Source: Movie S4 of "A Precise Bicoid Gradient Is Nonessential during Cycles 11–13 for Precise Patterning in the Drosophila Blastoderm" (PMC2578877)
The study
The authors hold living Drosophila embryos in a microfluidic device where two side-by-side laminar streams keep the two halves at different temperatures. They film cytoplasm, nuclei or the Bicoid protein, and stain for patterning proteins.

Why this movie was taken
It is part of the live description of nuclei in an embryo exposed to a temperature step. One dechorionated embryo expresses His2AvD-GFP (histone-eGFP, shown in blue), which marks nuclei. Anterior is left, kept at 20°C; posterior is right, kept at 27°C. Single panel, 88 frames, multi-point scanning confocal, ×20 objective. Stacks of 30-34 planes from surface to mid-plane were taken at each time point; how they were combined here is not stated. The illumination of this system is uneven across the field. Images were generally 45 s apart during the main imaging period and 3-5 min apart outside it; the interval for this movie is not stated. No clock or scale bar is visible.

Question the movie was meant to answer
How do the divisions, positions and density of nuclei in the two halves of the embryo change over time under a temperature step?

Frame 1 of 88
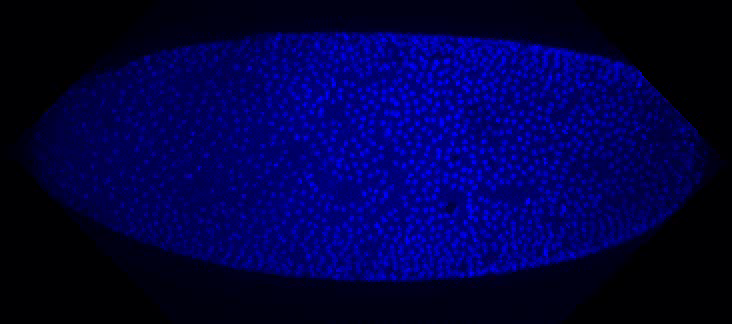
This is a syncytial Drosophila embryo: its nuclei share one cytoplasm and, after early divisions in the interior, lie in a layer beneath the plasma membrane. They normally divide almost synchronously, in mitotic waves set by Cdk1 and Chk1 activity, roughly doubling in density each cycle until the long interphase of cycle 14, when membranes enclose them as cells. His2Av-GFP sits in chromatin, so it reports nuclear position, chromatin condensation and division.

The cell-cycle machinery runs faster when warm. Holding the anterior at 20°C and the posterior at 27°C therefore asks whether one continuous cytoplasm can run two clocks, and what happens to nuclear spacing where they meet.

Nuclei already populate the surface from pole to pole, so migration to the cortex is largely complete. Discrete, mostly rounded nuclei with no cell outlines fit a late syncytial blastoderm, probably around cycle 12 or 13, though without a scale bar this is tentative. Nuclei are packed more closely in the warm posterior and midregion than in the cool anterior, which suggests the warm half has already divided ahead. Uneven illumination could hide some anterior nuclei, and one frame cannot show division timing; the next mitoses should test this.

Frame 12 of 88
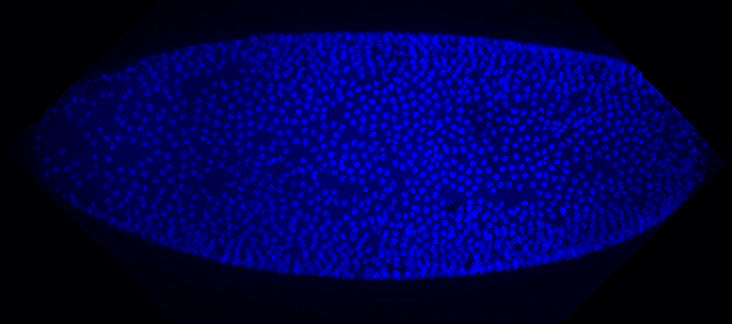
The nuclei are in interphase, growing rather than dividing. Across the embryo they become larger, rounder and more sharply defined, most obviously in the cool anterior, where small, faint nuclei become distinct discs. After mitosis, nuclei normally decondense their chromatin and swell as they import proteins, including histones, so the rising His2Av-GFP contrast probably reflects this, although a change in focus could contribute at the anterior end.

In the warm posterior, nuclei largely keep their neighbours and spacing, with no visible metaphase plates or separating daughter pairs. No mitotic wave therefore crosses the embryo in this interval. Small anterior nuclei beside larger posterior ones at the start would fit the cool half leaving its last mitosis later, but that division was not seen.

Now that the anterior nuclei are clear, they still look sparser, so dim illumination alone does not explain the density difference. It could be a cycle difference or regional spacing; the next divisions should tell.

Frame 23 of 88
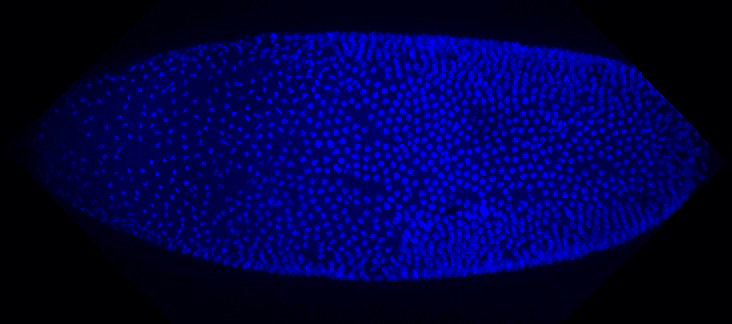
The cool anterior is entering mitosis while the warm posterior stays in interphase, so two cell-cycle phases now coexist in one cytoplasm. Anterior nuclei shrink from discs to compact, sharp spots as their chromatin condenses. At the anterior pole a few have already become faint, close pairs, the first daughters separating, while nuclei farther back are only condensing.

The graded spread suggests a mitotic wave, in other work a Cdk1 activation wave. It has not reached midembryo: nuclei there and behind remain large and round.

The whole nuclear layer is also moving. From about frame 14, nuclei on both sides of midembryo slide posteriorly, farthest near the middle (about 4% of the egg length, or three nuclear rows) and less toward the posterior pole, so the warm nuclei begin to be squeezed together. The egg outline does not move with them. This starts as the cool nuclei condense and before midembryo divides. In other embryos the actin-cap territories enlarge in mitosis (PMC8641897), so cool cortex entering mitosis may be pushing on interphase cortex; a temperature-driven cytoplasmic flow could do the same.

Warmth should speed the clock, so the cool half probably is not overtaking. The simplest reading is that the anterior is finishing a cycle the posterior has already completed, perhaps mitosis 13 beside interphase 14. If so, cool nuclei should double in number while warm ones do not divide.

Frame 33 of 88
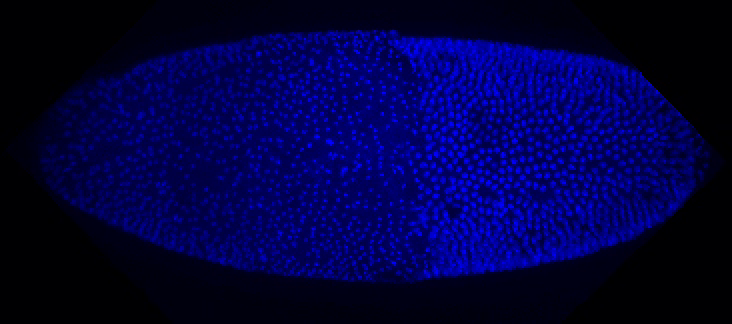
The cool nuclei divide as the mitotic wave runs from the anterior pole through midembryo, then stops abruptly at the edge of the warm population. Behind the front, compact chromatin masses give way to smaller, more numerous nuclei, some in close pairs, as expected of separating daughters. The flanks divide before the central surface just ahead of the boundary. Near the anterior pole, daughters already look larger and softer, so they are probably decondensing into interphase.

Warm nuclei stay round and undivided, leaving a boundary only a nucleus or two wide. Mitotic activity should spread through shared cytoplasm, so those nuclei are probably refractory, for instance in early interphase 14 with Cdk1 held low, rather than physically isolated.

The posterior slide continues through the division. The warm nuclei at the boundary lay almost exactly at mid-length when the slide began and have now been carried back about 8% of the egg length, roughly six nuclear rows. The two clocks therefore separated at midembryo, and the boundary sits behind it because the layer moved. Warm nuclei are packed about 15% more densely than before the slide, without dividing. Density in the anterior third now approaches theirs, as a one-cycle lag predicts, but the midregion has gained much less, partly because the cool layer is being stretched.

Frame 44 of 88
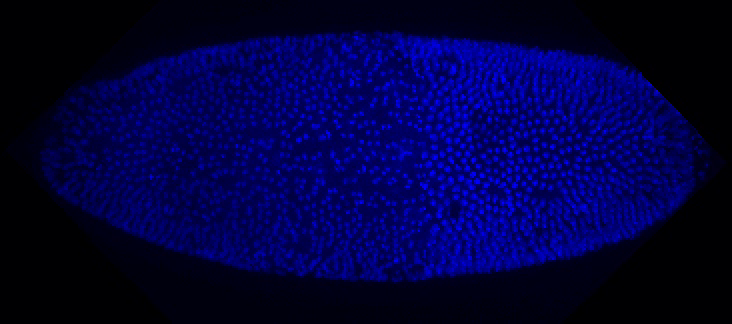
The cool nuclei are leaving mitosis and re-entering interphase, while the warm nuclei still do not divide. Near the anterior pole and along the flanks, the compact daughters become larger, softer and more evenly spaced, as expected when chromatin decondenses and the cytoskeleton spreads nuclei apart. Recovery lags just ahead of the boundary, where nuclei remain small, some in close pairs, consistent with the wave having arrived there last.

The posterior slide nearly stops: the boundary shifts by less than a nucleus, and the daughters of the anterior half drift about one row back toward the anterior pole. Nuclei in other embryos also move toward the poles just after mitosis and then partly return (PMC8641897). The boundary softens as the cool nuclei swell, so it marked a difference in cell-cycle phase rather than a physical barrier. That the warm nuclei sat out the whole mitosis strengthens the case for a one-cycle lag.

Density has not evened out: the central surface ahead of the boundary keeps patches without nuclei and is clearly sparser than the warm array. Stretching of that region during the slide and incomplete spreading could explain these gaps, as could damaged nuclei sinking inward, known from other embryos, but no sinking is resolved here.

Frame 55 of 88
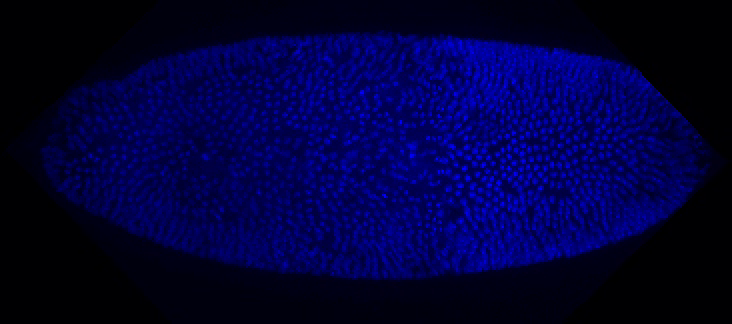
Both halves are now in interphase, and the cool nuclei are settling into their new array while the warm ones still do not divide. Just ahead of the boundary, the compact daughters enlarge, soften and spread into most of the central gaps, as expected from decondensation and cytoskeletal spacing; incomplete spreading therefore explains much of the earlier patchiness. A few small, bright nuclei persist at the boundary, perhaps delayed or damaged by mitosis there.

After its pause the posterior slide resumes: the boundary moves back another two nuclear rows, and the warm nuclei behind it become smaller and more tightly packed, with gaps opening among them. Midembryo nuclei on the cool side move with it. The doubled cool nuclei may be pushing on their neighbours as they spread, but the first slide began before midembryo divided, so doubling alone cannot explain the movement; contraction within the warm cortex or flow beneath it could contribute.

Along the flanks, nuclei in both halves appear as elongated streaks. This would fit the apical-basal lengthening of cycle 14, but oblique viewing also contributes, and no membranes are labelled to confirm cellularization.

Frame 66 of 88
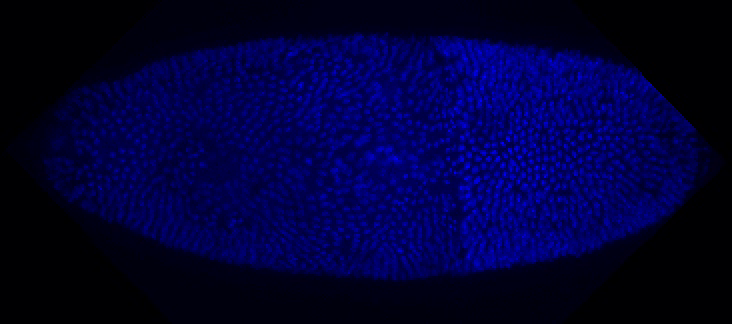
Both halves stay in interphase, and the system is now rearranging nuclei rather than making more. Warm nuclei still do not divide but become smaller, more angular and closer together, and most of the gaps that had opened among them close. The boundary slips posteriorly by another row or so early on, then stays put and straightens into a narrow, nucleus-poor seam with a few small, bright bodies, perhaps fragments of nuclei damaged there.

Ahead of the seam, the cool nuclei grow larger, softer and more elongated, some lying slanted and appearing to overlap around midembryo. This suggests crowding or tilting after their division, although nuclei lying out of focus would also blur.

The sharper texture of the warm half would fit cellularization running ahead there, with membranes and cytoskeleton fixing nuclear positions, while the younger cool array is still adjusting. That is a guess without a membrane marker. The seam could be a shallow fold or simply a mismatch between the two arrays.

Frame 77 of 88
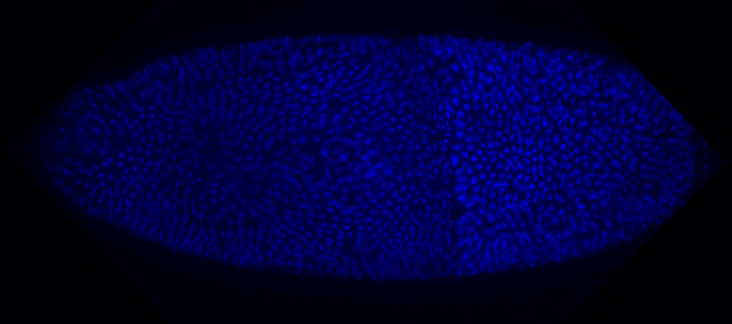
The warm nuclei leave their tight, regular array while the cool array changes less, so the halves still differ although neither visibly divides. Warm nuclei become larger, rounder and less evenly spaced, first along the flanks, where elongated streaks give way to rounded profiles, and later across the central surface. Their profiles broaden by nearly a fifth. This could mean that cells there have finished cellularizing and are starting the shape changes of gastrulation, when nuclei shift and tilt within the epithelium. No furrow is resolved, though, and a shift in the depth sampled could contribute.

Cool nuclei stay elongated along the flanks, and the blurred, overlapping patch at midembryo partly resolves into separate nuclei, consistent with a younger cycle 14 array still ordering itself. Their spacing is not measurably more regular than before.

The posterior slide is over: the seam holds within half a nucleus, with a slight relaxation back toward the anterior. Small nuclei still border it on the cool side, so there is no sign that they have been cleared. My suggestion that warm nuclei were already fixed in position now looks wrong, or at best temporary.

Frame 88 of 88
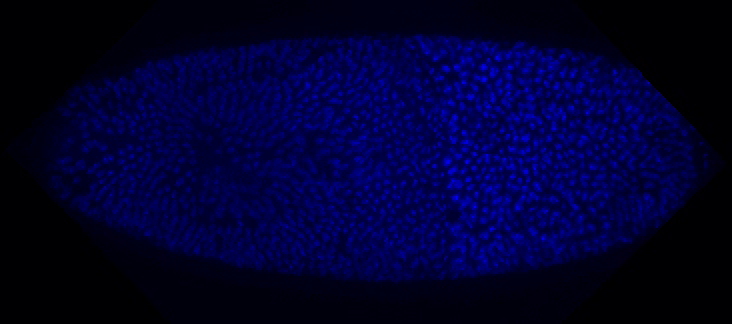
The layer now changes slowly, and neither half divides again. At midembryo the blurred, overlapping patch fades into separate nuclei. In the anterior third, nuclei lie slanted around a dark, nucleus-poor spot, so cells there may be tilting or drawing inward. This would fit the cool half approaching gastrulation movements later than the warm half, but the cool array loosens only slightly, no furrow is resolved, and sampling at a different depth could look similar.

Warm nuclei go on becoming larger and more irregular, and fewer can be told apart in the same area, as nuclei overlap or shift in depth. The seam softens and relaxes anteriorly by nearly a nucleus, yet near it smaller cool nuclei still border larger warm ones. It ends well behind mid-length, at about 62% of the egg length from the anterior pole.

Overall, the movie shows one mitosis confined to the cool side, together with a posterior displacement of the nuclear layer. The two halves end with similar counts per area only because the warm array has loosened; when most compact it was about a third denser. Warm nuclei sitting out a whole mitosis favours a one-cycle lag, two local clocks in one cytoplasm. Density supports this less firmly: before the mitosis the warm half was only about 1.2 to 1.6 times as dense as the cool half, not twice, and its preceding division was never seen.

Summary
This syncytial embryo's nuclei share one cytoplasm, but its two halves run their cell cycles out of phase. Times are frame numbers because the interval is not stated. At frame 1, His2Av-GFP shows nuclei at the surface throughout, sparser in the cool anterior. Nuclei enlarge in interphase to frame 12. From about frame 14, as the cool nuclei condense, the nuclear layer slides posteriorly. By frame 23 the first cool daughters separate at the anterior pole; by frame 33 mitosis has swept through midembryo and stopped at undivided warm nuclei. Those nuclei lay at mid-length before the slide and now sit about 8% of the egg length farther back. Cool daughters decondense and spread through frames 44-55. After a pause, the boundary moves back another three to four rows between frames 44 and 66 while warm nuclei crowd together, then holds as a seam.

Warm nuclei become larger and irregular from frame 77. The cool array loosens only slightly by frame 88; gastrulation movements may be approaching, but no furrow is resolved. Probably cool mitosis 13 occurred beside warm interphase 14, with Cdk1 able to rise only on the cool side; neither cycle number nor Cdk1 was measured.

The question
The movie answers partly. Division timing differs clearly: cool nuclei divide once, from about frame 22 at the pole to frame 33 at the boundary, while warm nuclei show no division. Positions change in two posterior slides (frames 14-33 and 44-66) that carry the boundary from about 51% to 63% of the egg length from the anterior pole, with slight relaxation afterwards. A companion embryo at uniform 23°C shows no comparable displacement at midembryo in its last two interphases.

Density changes through both division and movement. The anterior third rises about 1.7-fold with mitosis, the midregion only slightly, partly because the slide stretches it. The warm half rises by about a quarter to a third to frame 66 without dividing, by compaction, and is then about a third denser than the cool half. Counts converge by frame 88 as the warm array loosens. Warm nuclei sitting out the mitosis favour a one-cycle lag, but the warm half began only 1.2 to 1.6 times as dense, not twice; nuclear movement or loss before filming could account for the shortfall. The warm half's preceding division is not seen, and without a clock, cycle lengths cannot be given. One embryo cannot prove that temperature caused the lag.

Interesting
1. The mitotic wave stops within a nucleus or two of the warm population (frame 33), at nuclei that started at mid-length. Warm nuclei may be refractory, with Cdk1 held low in interphase 14. The sharp stop is clear; the mechanism is a guess. A Cdk1 activity sensor, or reversing the step, would test it.

2. The nuclear layer slides posteriorly twice, first before midembryo divides and again after the cool division. Doubling alone therefore cannot drive it. Cool cortex entering mitosis, where actin-cap territories enlarge in other embryos (PMC8641897), may push on warm interphase cortex; contraction on the warm side or temperature-driven flow could also do it. I am sure of the movement but unsure of its cause. Tracking nuclei with actin and myosin markers, or blocking the cool division locally, would separate these.

3. Small nuclei and nucleus-poor gaps border the boundary from about frame 55 and persist to the end. They could be nuclei damaged or delayed by dividing beside interphase neighbours, or only crowded and tilted ones. My confidence is low, because no sinking is resolved. Deeper imaging with a DNA-damage marker, and Chk2 mutants, where damaged nuclei are known to stay at the surface, would test this.

